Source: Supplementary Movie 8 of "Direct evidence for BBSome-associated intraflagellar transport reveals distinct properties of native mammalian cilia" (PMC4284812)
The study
The authors use adenovirus to express fluorescently tagged proteins in olfactory sensory neurons of mice, then image the living olfactory epithelium en face to study intraflagellar transport (IFT, motor-driven movement of protein particles along cilia) and its possible cargoes. Each neuron has a dendritic knob from which many cilia project.

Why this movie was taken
It compares an olfactory signalling protein with a BBSome protein in the same neuron. Left panel: ACIII:GFP (adenylate cyclase III, a transmembrane signalling enzyme). Right panel: BBS4:mCherry (a BBSome subunit, the reference label here). Middle panel: merge, ACIII green and BBS4 red. Live TIRF microscopy of freshly dissected tissue in artificial cerebrospinal fluid at 35 °C; the general methods give 200 ms exposures for 2–3 min, at 5–10 Hz. The exact frame interval and playback speed of this file are not stated. A scale bar is drawn, but its length is not given.

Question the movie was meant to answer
How are ACIII and BBS4 distributed in the cilia, does either signal move, and how do the two compare over time?

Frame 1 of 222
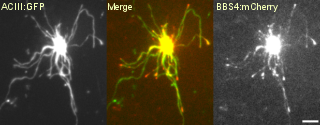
A single olfactory sensory neuron is seen from the mucus side, its dendritic knob radiating cilia of very different lengths. These cilia are the odour detectors: odorant receptors act through a G protein on ACIII, which makes cAMP and opens channels in the ciliary membrane. Cilia make no protein of their own, so ACIII must enter from the knob and spread outward by diffusion, motor-driven transport or both. In other cilia, kinesin-2 carries IFT particles toward the tip and dynein-2 returns them, while the BBSome rides along as an adaptor for membrane proteins. The experiment asks whether ACIII travels with it.

The two proteins are already arranged differently. ACIII:GFP fills the cilia almost continuously from base to tip, as expected of an enzyme spread through the membrane. BBS4:mCherry is faint and patchy along the shafts but concentrated at many distal ends, including short cilia near the knob, perhaps where particles pause or reorganise before returning. The longest cilium trailing away from the knob carries clear ACIII but little detectable BBS4, so the two need not match in steady-state abundance. Both saturate the knob, where overlap is uninformative: it holds the basal bodies and probably a large protein pool. One frame cannot show movement.

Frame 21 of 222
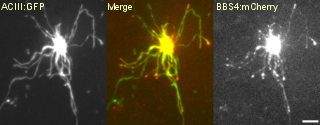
The neuron is carrying BBS4 in both directions inside cilia that stay in place. In the cilia curving away beside the knob, BBS4:mCherry particles move outward along both shafts, while others on the shaft nearer the crossing cilia move back toward the knob about half as fast. In the long bundle below the knob, one faint particle also returns. Steady ACIII:GFP outlines exclude bending, and directional movement both ways is not explained by bleaching. The likeliest cause is BBSome-containing particles on IFT trains, pulled outward by kinesin-2 and inward by dynein-2, although no motor is labelled.

Most of the bright BBS4 tips persist while the shafts change. They could be pools that exchange particles in balance, or stalled material; steady brightness does not distinguish these.

Most ACIII stays in a continuous membrane pool, but a small fraction moves. A faint ACIII spot travels inward with the returning BBS4 particle in the bundle, and another begins to return along the curving shaft. Some of the enzyme is therefore probably riding the same trains.

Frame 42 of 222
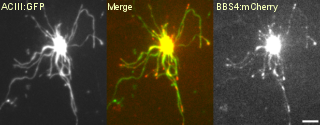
The neuron is visibly carrying BBS4 outward along the long bundle below the knob. A BBS4:mCherry particle enters from the crossing cilia and advances steadily, covering about half the scale bar, while the bundle's ACIII:GFP outline stays still. It looks brightest midway, where it meets a fainter particle coming back; both then continue, so the sharpening is probably two particles passing. This steady progress favours motor transport over diffusion, and outward movement would fit kinesin-2. Farther along the bundle, an earlier, weaker particle reaches the BBS4 focus where the bundle separates.

In the cilia curving beside the knob, outward and inward BBS4 particles also cross and keep going, as expected of two-way IFT. Most tip pools persist, so traffic coexists with lasting distal accumulations.

The bright outward BBS4 particle carries no detectable ACIII, but ACIII is not wholly still. A faint ACIII spot moves toward the knob with the returning BBS4 particle until the two tracks cross, and another returns along the curving shaft. Cargo therefore seems to differ between trains.

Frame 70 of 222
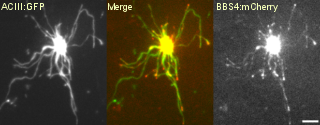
The neuron keeps sending BBS4 outward in discrete particles. The punctum in the long bundle advances at nearly constant speed, covering about two-thirds of the scale bar, and is approaching the distal focus by the end. A weaker punctum seen behind it does not follow: it edges back toward the knob and fades, with a faint ACIII:GFP spot beside it, so it is probably returning material. A second, fainter outward particle enters from the crossing cilia. Between these particles the bundle holds only weak BBS4:mCherry, as expected of gaps between IFT trains; the clearing is local, so bleaching alone is unlikely to explain it.

In the cilia curving beside the knob, outward BBS4 particles approach the tips while two others move back along the same shaft. Most tip pools persist, and one train reaches the tip of the distant cilium beside the knob.

Most ACIII remains continuous, and the leading bundle particle passes without a visible ACIII change. On the curving shaft, however, faint ACIII spots follow the BBS4 particles in both directions, so a minor mobile fraction travels with them there.

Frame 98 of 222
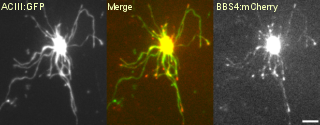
The outward BBS4 particle in the long bundle now reaches the distal focus. As it closes in, the focus first looks drawn out toward the knob; the particle then merges with it, and the brightest BBS4:mCherry comes to lie slightly farther out. The stretching is thus mainly a train arriving, and delivery adds to the lasting pool, which is brighter at the end than at the start. It probably marks the end of a shorter cilium, where IFT trains can reorganise. A second, fainter train follows along the bundle.

In the cilia curving beside the knob, one outward particle arrives at its tip, another leaves the bright bend, and a returning particle nears that bend. The short cilia keep their bright BBS4 tips while this goes on.

ACIII:GFP does not gather at the bundle's focus when the particle arrives. Elsewhere a small fraction is moving: faint ACIII spots return along the curving shaft with BBS4, and a clearer one runs toward the knob along a short cilium below it, again beside a returning BBS4 particle. The bulk membrane pool stays steady.

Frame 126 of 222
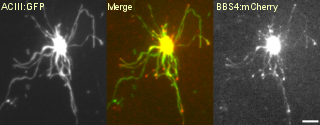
The neuron's BBS4 traffic is now clearest close to the knob. In the curving cilia, BBS4:mCherry beyond the bright bend becomes a bead, then an extended streak made of closely spaced particles, and moves outward at a steady pace for more than half the scale bar. On the neighbouring shaft, another BBS4 particle travels the opposite way, and an earlier one completes its return to the bend. Where cilia cross below the knob, a strong BBS4 patch changes shape and ends weaker while nearby tips stay bright, so local redistribution explains it better than bleaching.

Above the knob, one short-cilium BBS4 spot gains a side lobe near the end of the interval, probably from newly arrived material or a slight shift of an adjacent cilium. The long bundle's focus stays in place and ends compact as more material joins it, and a faint train also runs outward along the long trailing cilium.

Most ACIII:GFP stays evenly spread. A faint ACIII spot returns with BBS4 along the curving shaft, and another moves inward in the bundle near the crossing cilia with no clear BBS4 partner, so mobile ACIII and visible BBS4 do not always match.

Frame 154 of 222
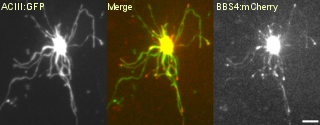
The neuron is loading the long bundle with BBS4 again. A BBS4:mCherry train emerges from the crossing cilia into the stretch left faint behind earlier trains and moves outward by about half the scale bar, brightening and lengthening into a streak. Its outward track makes entry from the knob the source, and this local gain cannot be bleaching. Near the distal focus, a faint streak seems to leave toward the knob while the focus dims, which may be material starting its return.

In the curving cilia, the train that left the bend earlier keeps advancing along one shaft without a lasting pause, while the returning particle on the neighbouring shaft continues toward the knob. The beads on two shafts are therefore opposing traffic in separate cilia. The side lobe above the knob disappears, while most tip pools remain.

The long trailing cilium carries a second faint BBS4 particle outward, so it receives trains despite its low BBS4 level. ACIII:GFP does not rise with the refilled bundle, but a faint ACIII spot accompanies the particle returning along the curving shaft.

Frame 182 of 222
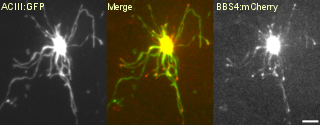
The neuron is moving BBS4 in opposite directions along separate tracks in the cilia curving beside the knob. On one shaft, the outward BBS4:mCherry train reaches the distal end, so the smooth line in the outer stretch fades behind it. On the neighbouring shaft, one particle finishes its run back toward the knob, a fainter one follows, and a third sets out inward from the tip. At the same time a fresh, bright load passes out through the bend onto both shafts. The bend stays bright throughout, so it is probably a crowded entry region through which trains pass rather than a single train.

In the long bundle, the streak resolves into two closely spaced trains moving outward together toward the distal focus, which leaves the stretch behind them fainter. Most short-cilium tip pools stay put.

ACIII:GFP fills both curving shafts and does not thin where BBS4 fades, so its bulk pool does not depend on local BBS4 load. On top of it, faint ACIII spots move inward with the fainter particle and with the one leaving the tip, as expected if returning BBSome trains remove a little membrane enzyme.

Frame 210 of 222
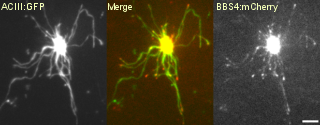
The neuron is redistributing BBS4 in the cilia just below the knob. A BBS4:mCherry load runs outward along the strand linking the knob to the patch where cilia cross; the strand brightens as it passes and then thins. Small separate puncta appear along several shafts nearer the knob, while the crossing patch ends dimmer. This fits one load clearing as new IFT particles enter. Neighbouring tips stay bright, so bleaching alone is a poor explanation, and they again outlast the shaft traffic.

In the curving cilia, the load that left the bend condenses into beads on the two shafts, lingers, and then moves outward as parallel streaks, again as separate traffic in each cilium. Other particles still return along one shaft. The two trains in the long bundle near the distal focus, and one meets it, so the focus appears faded and drawn out toward the knob without dispersing.

The bulk ACIII:GFP pool remains continuous and shows no change with the load below the knob or the bundle's trains. Faint ACIII spots still travel inward with both returning BBS4 particles on the curving shaft, so a small part of the enzyme keeps moving with BBSome traffic.

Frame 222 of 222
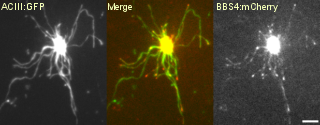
The neuron is still sending BBS4 through its cilia as the movie ends. Where the long bundle leaves the crossing cilia, smooth, faint BBS4:mCherry brightens into a streak and then a small focus, which edges outward only slightly. This fits another IFT load entering, but the shift is too short to establish a run. At the bundle's far end, another train joins the distal focus, which becomes compact again, so that pool is fed by arrivals without dispersing.

In the curving cilia, one bead stays almost in place for most of the interval before lengthening into a streak, which was probably a pause. On the neighbouring shaft other particles keep moving outward, so traffic continues separately in each cilium. Most short-cilium tip pools persist.

ACIII:GFP remains continuous and steady in bulk. Across the movie, a stable membrane pool coexists in the same cilia with a small mobile ACIII fraction, seen most clearly beside BBS4 particles returning toward the knob.

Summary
The olfactory neuron holds most ACIII:GFP as a nearly continuous pool of membrane enzyme along its cilia, suited to making cAMP over a wide odour-detecting surface. BBS4:mCherry forms moving shaft particles and longer-lasting tip pools, as expected if BBSomes ride IFT trains that enter from the knob, reorganise distally and return. A small ACIII fraction moves with some of these particles.

Times are frame numbers, because the frame interval is not stated. At frame 1, BBS4 was already patchy and concentrated at many tips. From frames 1 to 21 its particles were moving both ways. One bright particle ran outward along the long bundle from about frame 20, passed a returning particle near frame 32, and joined the distal focus near frame 93. Further trains followed and refilled the bundle by frame 154; a pair reached the focus near frames 205–222. In the curving cilia, opposing runs crossed repeatedly, including one outward train from about frame 85 to 180 and returns throughout. The bulk ACIII pattern stayed steady.

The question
The movie answers this well. Distribution is clear: ACIII fills cilia almost continuously, whereas BBS4 is punctate and enriched at many tips. Both signals move. BBS4 travels outward at about 1.7 to 2.5 scale bars per 100 frames and inward at about 0.9 to 1.5; absolute speeds need calibration. Faint ACIII spots, adding only roughly a tenth to the local shaft signal, follow BBS4 in both directions on one curving shaft and inward in the bundle (frames 1–35). Agreement is partial: the brightest outward bundle trains carry no detectable ACIII, and one inward ACIII spot (frames 97–125) has no clear BBS4 partner. Because the two brightnesses do not scale, leakage between labels is unlikely to explain the matches. The bulk ACIII pool does not change with BBS4 load. Overlap in the saturated knob is uninformative.

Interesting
First, ACIII carriage differs between trains. It is clearest on returning particles, and absent from the bright outward trains in the bundle. Returning BBSomes may remove excess membrane enzyme; in Chlamydomonas, BBSomes load certain signalling proteins onto retrograde IFT for removal (PMC7963478). Confidence in co-movement on the curving shaft is high, but in its purpose low, since a membrane bulge around a train could also raise ACIII. A general membrane label, and ACIII in BBSome-deficient neurons, would test this.

Second, BBS4 loading differs between cilia of one neuron. The long trailing cilium has clear ACIII but low BBS4, yet faint trains cross it (best in frames 92–148). It may receive fewer or smaller trains. An IFT subunit imaged in every cilium would separate these.

Third, tip pools differ in stability. The BBS4 tip pool of a distant cilium beside the knob falls by about half between frames 42 and 222, even though a train joins it near frame 70, while some short-cilium tips change little. ACIII there falls less. Turnover may differ between tips, but bleaching or a slight focus change could contribute; confidence is moderate. Bleaching single tips and measuring recovery would test this.

